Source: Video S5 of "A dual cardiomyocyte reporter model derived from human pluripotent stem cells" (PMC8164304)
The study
The authors engineer H9 human pluripotent stem cells with lentiviruses so that cardiomyocytes differentiated from them (GiWi protocol) carry two reporters. One is mCherry (red) driven by the alpha myosin heavy chain (aMHC) promoter, designed to report atrial cardiomyocytes. The other is ASAP2f (green), a membrane voltage indicator whose fluorescence changes with membrane potential.

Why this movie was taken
It belongs to a set (Videos S3 to S5) of live, day 29 cultures carrying both reporters. The shared caption lists brightfield, ASAP2f and mCherry; the frames seen here are a single red panel, so this file is probably the mCherry channel, though this is inferred from colour and file order. No drug treatment is mentioned. There are 93 frames; frame interval, total duration and scale are not given, and no clock or scale bar is visible in the frames seen.

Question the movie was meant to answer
Where in the field is red reporter signal present in the live culture, and does its position, shape or brightness change over time?

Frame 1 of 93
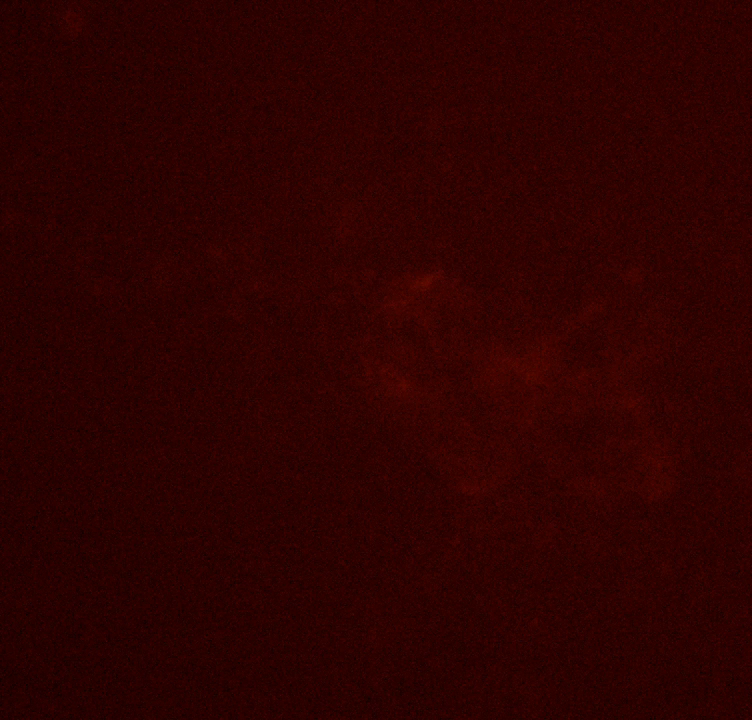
The system is a day 29 culture of cardiomyocytes differentiated from human pluripotent stem cells by switching Wnt signalling on, then off. The companion brightfield recording of this field shows a thick, multilayered cell mass tapering into a cable, not a flat sheet. In such cultures, neighbouring cells couple through gap junctions; each action potential releases calcium, sarcomeres shorten, and the beating cells drag the tissue with them. These cells carry two reporters: ASAP2f in the membrane, which follows voltage, and mCherry driven by the αMHC promoter, probably the signal shown here. mCherry is a stable protein, so its brightness reports accumulated promoter activity over days, not voltage or calcium. Any quick change would more likely come from cells moving or shifting focus as they contract than from new expression.

At the start, αMHC reporter signal is weak and confined mostly to the mass, where a brighter streak and a knot are joined by hazy, branching bands around dimmer gaps; cells out of focus probably add haze. Fainter spots outside it include a row along the cable, so weakly reporting cells or fragments probably lie there too. Dim tissue may hold non-myocytes or cardiomyocytes with a weak or silenced transgene. In human embryos, αMHC is made in early ventricle as well as atrium (PMC7324479), so signal alone does not prove atrial identity. One frame cannot show whether the tissue beats.

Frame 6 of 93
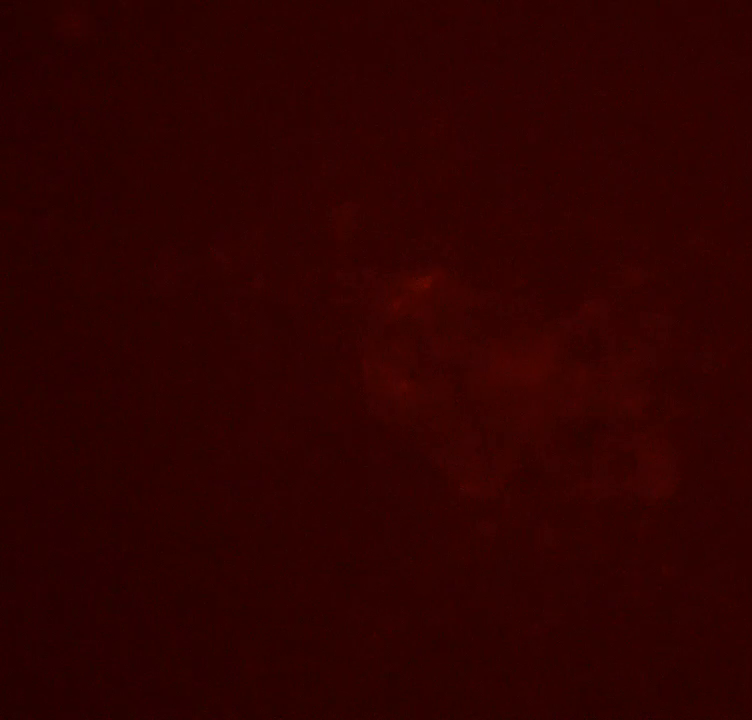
The expressing cluster holds still over these six frames: the brightest streak at its upper edge, the knot below it and the hazy bands around the dimmer gaps keep their positions and spacing. No cell pulls toward its neighbours and relaxes, so no contraction is visible so far. The sheet may be resting between beats, beating too weakly here to shift this blurred signal, or not beating at all. Without a known frame interval, these cannot be separated.

The αMHC reporter pattern is also steady, as expected for accumulated mCherry, whose amount should barely change over a short recording. The patch's edges and a faint spot above it look slightly clearer only because image grain fades, so this is not evidence of cells switching on the promoter. Steady mCherry also says nothing about electrical silence, since these cells could fire action potentials without altering it.

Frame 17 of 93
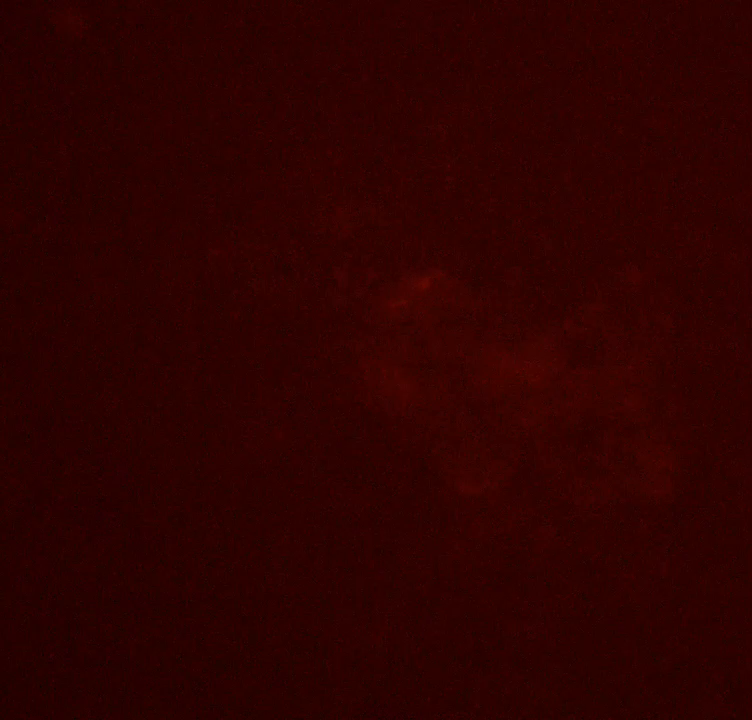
The αMHC-reporter cluster shows no clear change over this interval. The bright streak at its upper edge, the smaller spot beside it and the hazy bands around the dim gaps keep their relative positions throughout, so the expressing cells remain seated in the sheet, with no sign of migration or rearrangement. A beat large enough to detect should pull these landmarks together and then release them, and none does so here. Small or local twitches could still be hidden in such a dim, blurred signal, or fall between the sampled moments.

The knot below the streak fades into the haze while the lower lobe's rim looks slightly crisper, but these differences are no larger than the flicker between neighbouring frames. They therefore do not show cells losing or making mCherry. The stable pattern, with no obvious overall fading, fits a long-lived protein reporting past promoter activity, and still leaves the cells' electrical activity unknown.

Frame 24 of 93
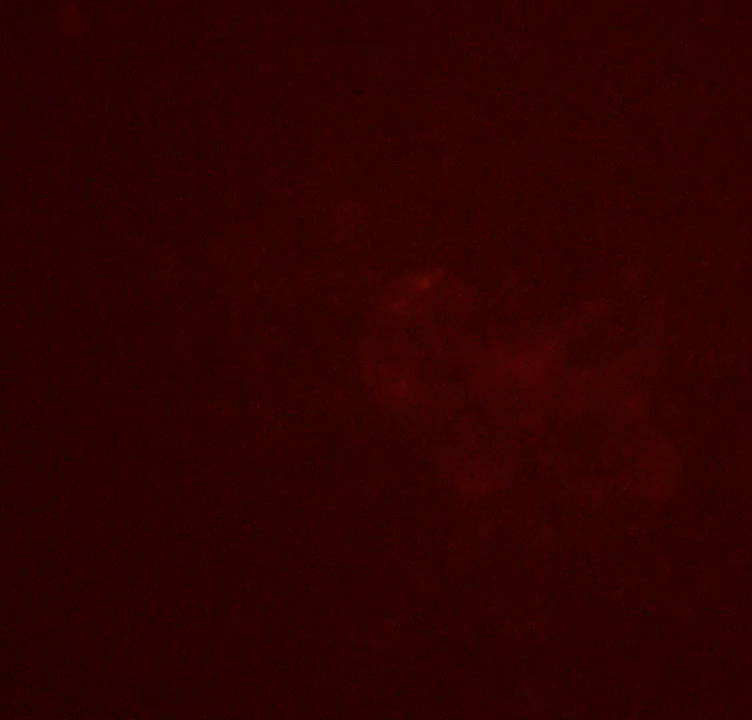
The αMHC-reporter cells again show no visible contraction or rearrangement: the bright streak at the cluster's upper edge stays seated against the hazy bands and lower lobe, with no coordinated pull and release.

The knot below the streak, which had faded into the haze, is distinct again. Its return in the same place supports reading that fading as flicker, since cells could hardly lose and remake stable mCherry over so few frames. The small spot beside the streak now blends into it, but its clarity also varies from frame to frame, so this is not evidence of a cell shortening. The cluster probably keeps a nearly constant mCherry store. Whether its cells are quiescent or beating too subtly to shift this blurred signal remains open.

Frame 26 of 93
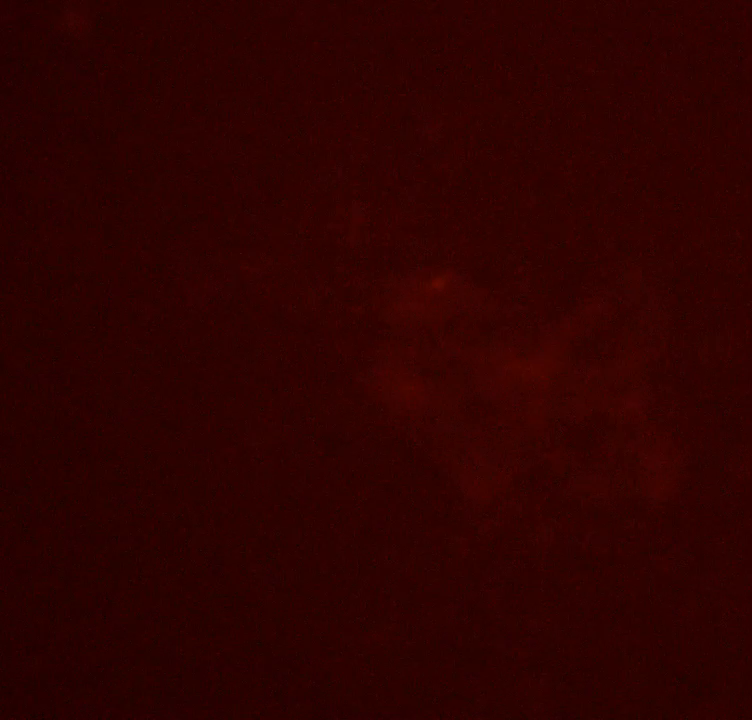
The tissue contracts for the first time, pulling cells of the tapering cable toward the expressing mass. The pull starts faintly at frame 25 and is strong by frame 26. The faint spots along the cable move farthest, by about 4% of the field's width, while the upper-edge streak moves about 1.6% in the same direction and the far lobe hardly moves. The flank knot travels about as far as the streak and also deeper into the mass. The nearer flank loses its curved rim and the lower lobe narrows to a wedge. Movement that fades with distance across the mass cannot be a stage shift, though focus change may add to the blurring.

The probable cause is sarcomere shortening after an action potential, with force passed through cell junctions. Because spots on the cable outrun the streak, the tissue between them is shortening, so weakly reporting cells probably contract as well. mCherry is being moved and defocused, not made or lost. Earlier frames therefore more likely caught a rest than a culture unable to contract; a return to the earlier shape would support a beat.

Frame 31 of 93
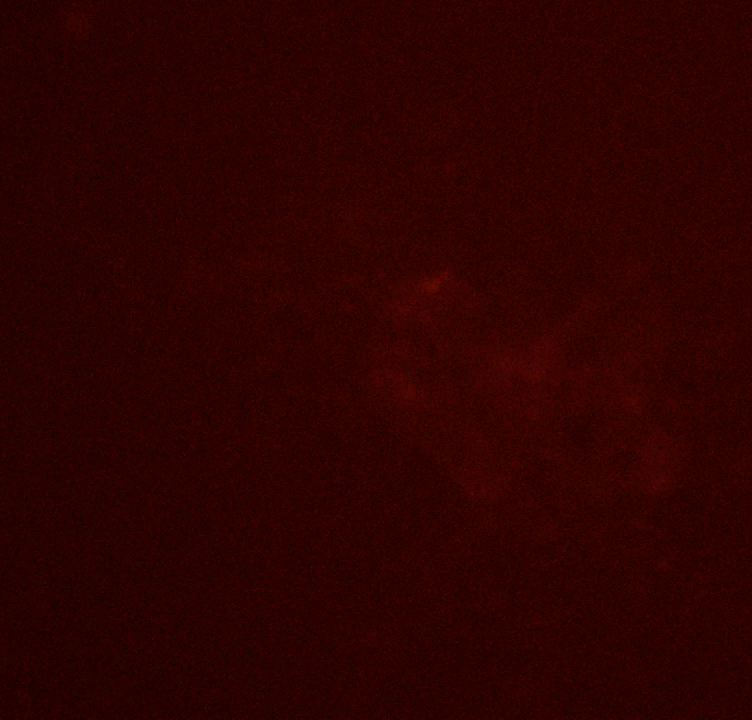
The contraction peaks and relaxation is well under way by frame 31. The upper-edge streak is farthest inward at frame 27, about 2% of the field's width from rest, then slides outward frame by frame and has regained about half of that distance by frame 31. The flank knot follows a similar course. The cable spots peak at about 5 to 6% around frame 28 and release later, with about three quarters of their displacement left. The wedge tip also lags, peaking around frames 29 and 30. Shortening thus took about two frames, and recoil starts almost at once, without a long hold.

This course fits cardiomyocytes in which calcium is already falling while some cross-bridges stay attached. In other pluripotent stem cell-derived cardiomyocytes, calcium is pumped back into stores by SERCA (PMC3069979), and incomplete maturation can slow its handling (PMC4055054). The far lobe, nearly still during shortening, drifts slightly crosswise while the streak recoils, so tension is probably redistributed as regions relax out of step. The steady return already makes a lasting shift of the tissue unlikely. The mCherry signal shows no net gain or loss beyond frame-to-frame variation.

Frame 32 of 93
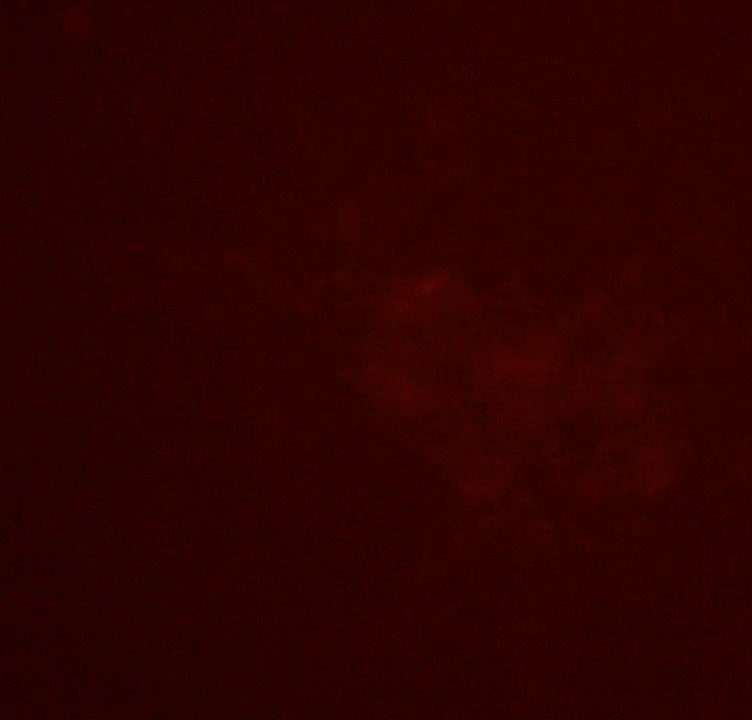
The expressing cells recoil further in this single frame step. The upper-edge streak slides outward again and keeps only about a quarter of its peak displacement, and the flank knot and tip of the lower wedge return by similar amounts. The cable spots spring back most, in one of their largest outward steps, yet still keep about two fifths of their displacement. Relaxation is therefore continuing, and tissue along the cable is lengthening faster than the mass itself. Probably many cross-bridges have now detached as calcium falls, so stretched matrix and neighbouring tissue can draw the cable out again.

The hazy bands, the dim gap inside the far lobe and the faint spots outside the cluster look clearer, but image grain drops across the whole field at once, so this does not show new mCherry or newly expressing cells. The movement back toward the starting layout favours a beat over a lasting shift of tissue or focus.

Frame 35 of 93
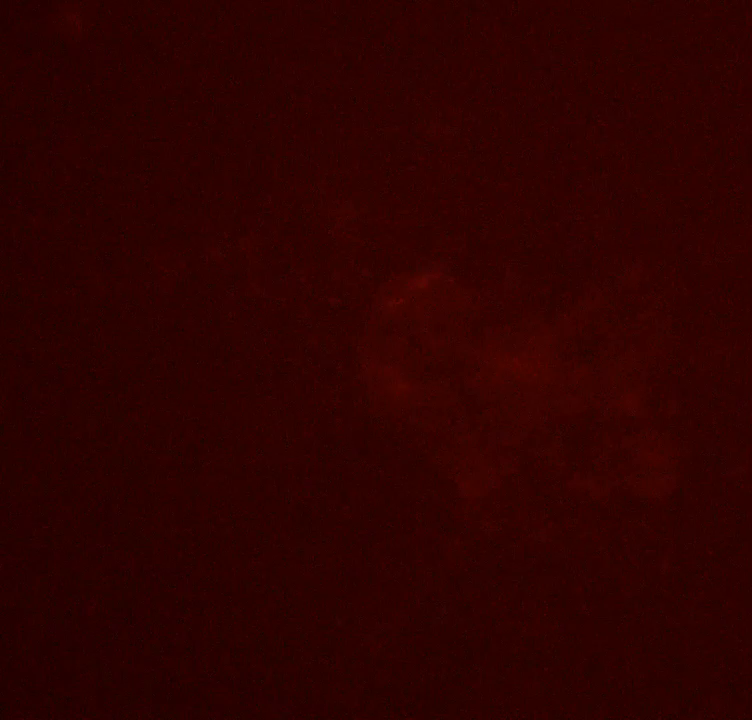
The expressing cells complete their recoil, so the tissue regains its resting layout after one contraction. The upper-edge streak is back near its starting place by frame 33 and the cable spots by frame 34. At frame 35 both lie slightly beyond rest, outward, by about 0.3 to 0.5% of the field's width, as does the flank knot. The nearer flank has regained its curved rim and the small spot beside the streak is distinct again. The far lobe is still slightly off in its own crosswise direction, so regions do not finish together.

Return of both position and shape makes a beat the best reading and a lasting shift of tissue or focus unlikely. The cells shortened within about two frames and released over about six. Probably calcium has fallen enough for most cross-bridges to detach, and elastic matrix and stretched neighbours pull the tissue back, slightly past rest. The sharper rim reflects cells returning to focus, not new mCherry. One cycle cannot show whether beating is rhythmic.

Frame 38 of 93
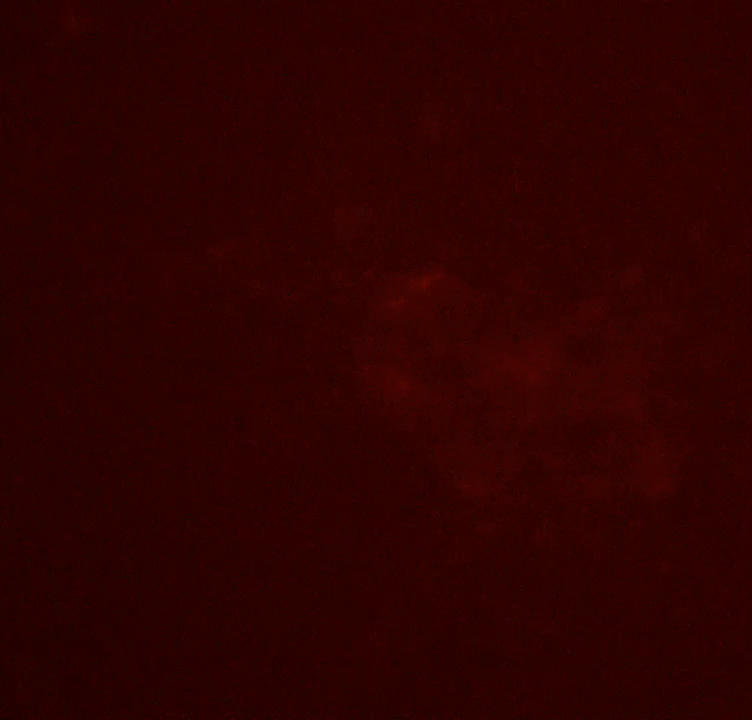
The expressing cells settle into rest. The upper-edge streak, which had recoiled slightly too far, eases back inward over frames 36 and 37 and lies at its resting place by frame 38; the cable spots do the same by about frame 37. No second shortening follows. The small overshoot and return fit passive recoil of elastic tissue after the cells let go, rather than another contraction. The stable layout strengthens the reading of one complete contraction and release, about ten frames from onset to near rest. The stillness fits diastole, when calcium is probably low and few cross-bridges are attached, although mCherry cannot show calcium or voltage directly.

The nearer flank's rim and the fine bright line at the tip of the lower lobe look much as they did before the beat, so the same reporter-bearing structures have come back into place. Only another beat would show whether the cells contract rhythmically.

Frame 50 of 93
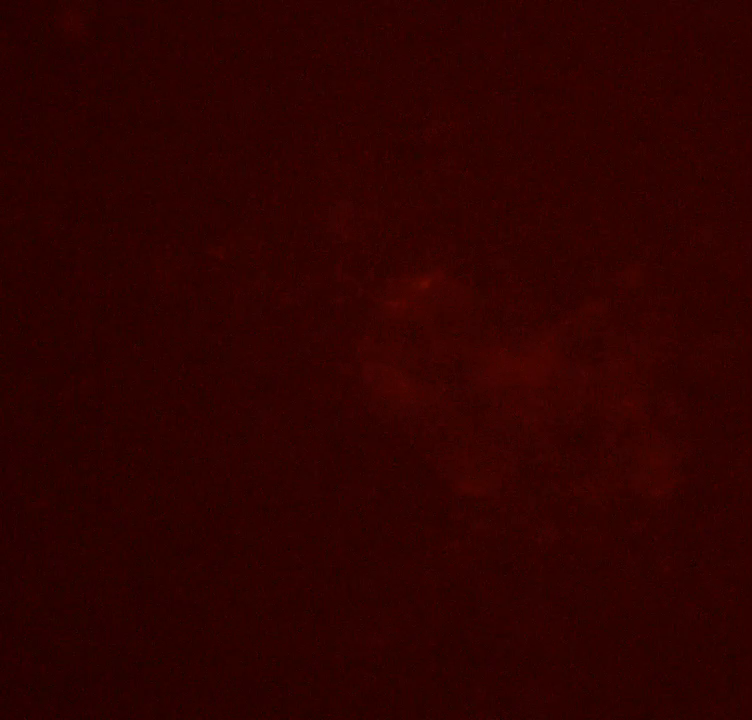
The expressing cells stay at rest throughout this interval. The upper-edge streak, the small spot beside it, the tip of the lower lobe and the far lobe keep their places and spacing, and the cable spots, which moved most in the beat, do not pull inward. The earlier contraction lasted about ten frames, so another like it would hardly have been missed; weaker, local twitches could be.

This long pause does not argue against rhythmic beating. The cells were already at rest in frame 1 and stayed so until about frame 25, so if the beats are regular and alike, the next would be expected only around frame 60 or later. Cells probably remain in diastole, with low calcium, until a pacemaking cell or neighbouring region depolarises them, though mCherry cannot show that.

The flank knot and the fine line at the lower tip keep their brightness to within flicker, so these cells' mCherry store does not visibly change.

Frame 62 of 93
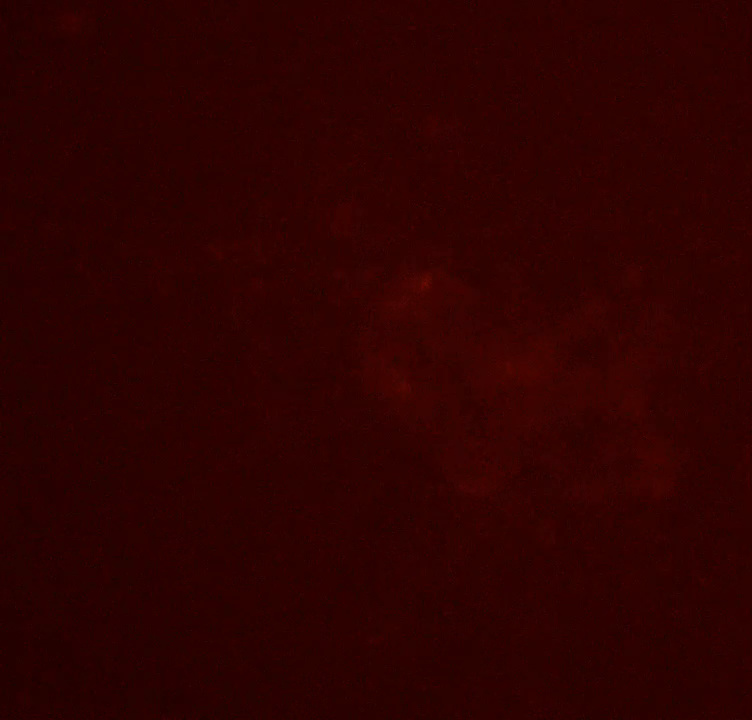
The expressing cells remain at rest, with no second contraction by frame 62. The upper-edge streak, the tip of the lower wedge and the far lobe keep their spacing throughout, without the inward jump or unequal flank movement of the earlier beat.

This rest has now lasted about 27 frames since relaxation, slightly longer than the rest recorded before the beat. That first rest began before the recording did, so its full length is unknown and the present delay does not yet count against a regular rhythm. If beating is regular, the interval between onsets must exceed about 36 frames. The pacemaking cells are probably still depolarising slowly toward threshold, but irregular or occasional firing would look the same here.

The flank knot sharpens and the spot beside the streak blurs by the end, while their neighbours stay put. These changes match earlier flicker, so they show neither an early twitch nor any change in the cells' mCherry store.

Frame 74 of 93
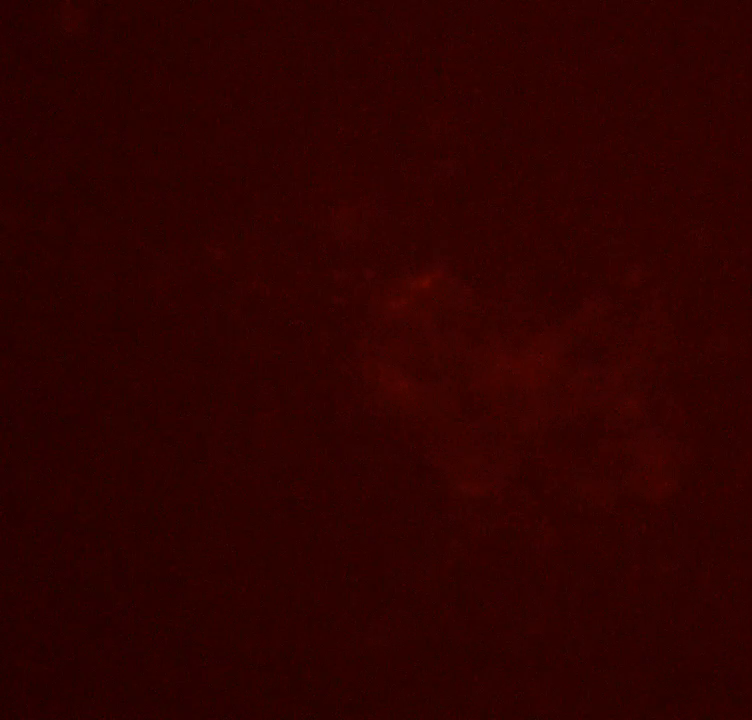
The expressing cells are still at rest, now for about 39 frames since they relaxed. The upper-edge streak, the lower lobe, the far lobe and the cable spots keep their positions and spacing, with no inward jump like the one at frame 26. A beat as long as the first would not have been missed. If the rhythm is regular, its interval must now exceed about 48 frames, so contraction and recoil would take up roughly a fifth of each cycle or less.

In other stem cell-derived cardiomyocytes, weak inward-rectifier potassium current and the funny current let the resting membrane drift toward threshold (PMC8235371). Here that drift is probably slow, or firing is irregular; mCherry cannot tell which.

The streak lengthens and the spot beside it sharpens from about frame 68, while the flank knot stays steady. Without displacement of their neighbours, this suggests flicker or slight focus drift rather than a local twitch or changed mCherry content.

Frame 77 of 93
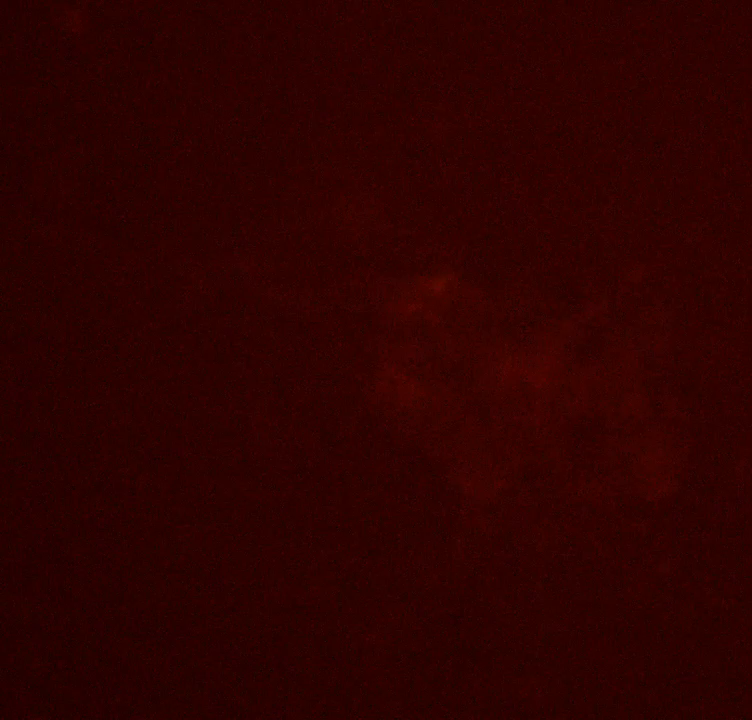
The tissue contracts a second time, starting faintly at frame 76 and strongly by frame 77. The upper-edge streak moves inward by about 1.6% of the field's width, the flank knot travels about as far and slightly deeper into the mass, and the far lobe barely moves. The faint spots along the cable again move farthest, more than twice as far as the streak, so tissue between them is shortening. The nearer flank loses its curved rim, and the lower lobe tapers to a wedge.

This repeats the direction, unequal movement and abrupt onset of the first beat, so a chance stage or focus shift becomes very unlikely. A new action potential has probably released calcium and re-engaged cross-bridges along a similar force path. The onsets lie 51 frames apart, with a long rest between, so the cells can contract repeatedly; one interval cannot establish regularity. The altered mCherry pattern reflects displacement and defocus, not new expression. It cannot show how much force the brightly reporting cells generate, but the shortening cable implies that weakly reporting tissue contributes.

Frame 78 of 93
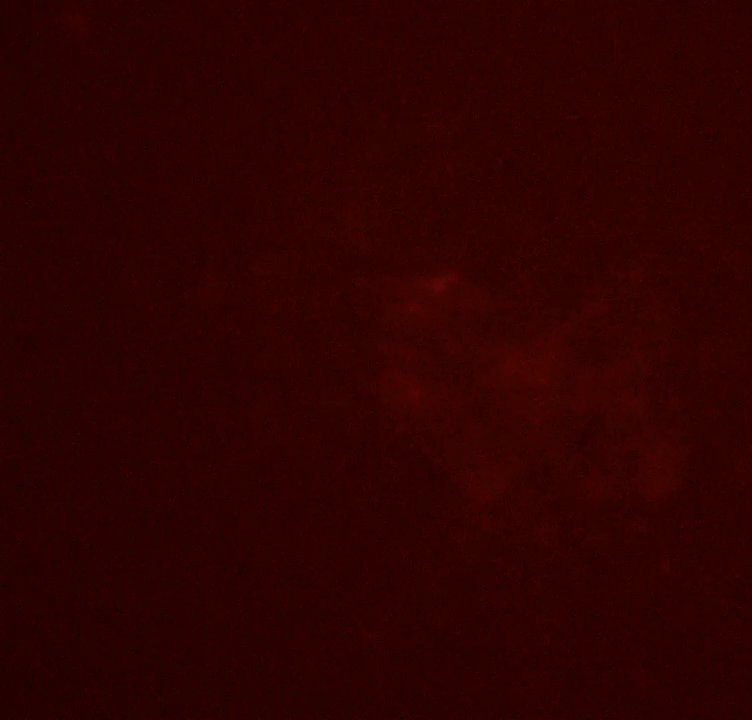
The tissue is still shortening in this single frame step, most of all along the cable. The cable spots move inward by a further third or more of the distance they had already covered, and the tip of the lower wedge about doubles its displacement. The flank knot shifts slightly further inward and deeper, while the upper-edge streak gains little and is close to its limit. The mass therefore nears full contraction first at its upper edge, while the cable and lower lobe follow by about a frame. This could reflect later activation there, or tension taking longer to draw in more compliant tissue.

An abrupt pull that ends within two to three frames repeats the first beat. Calcium is probably near its high point, keeping cross-bridges cycling, though mCherry reports neither directly. The spot beside the streak and the far lobe change only within flicker. In the first beat, the streak began recoiling about three to four frames after onset, so a similar course would release it around frames 79 to 80.

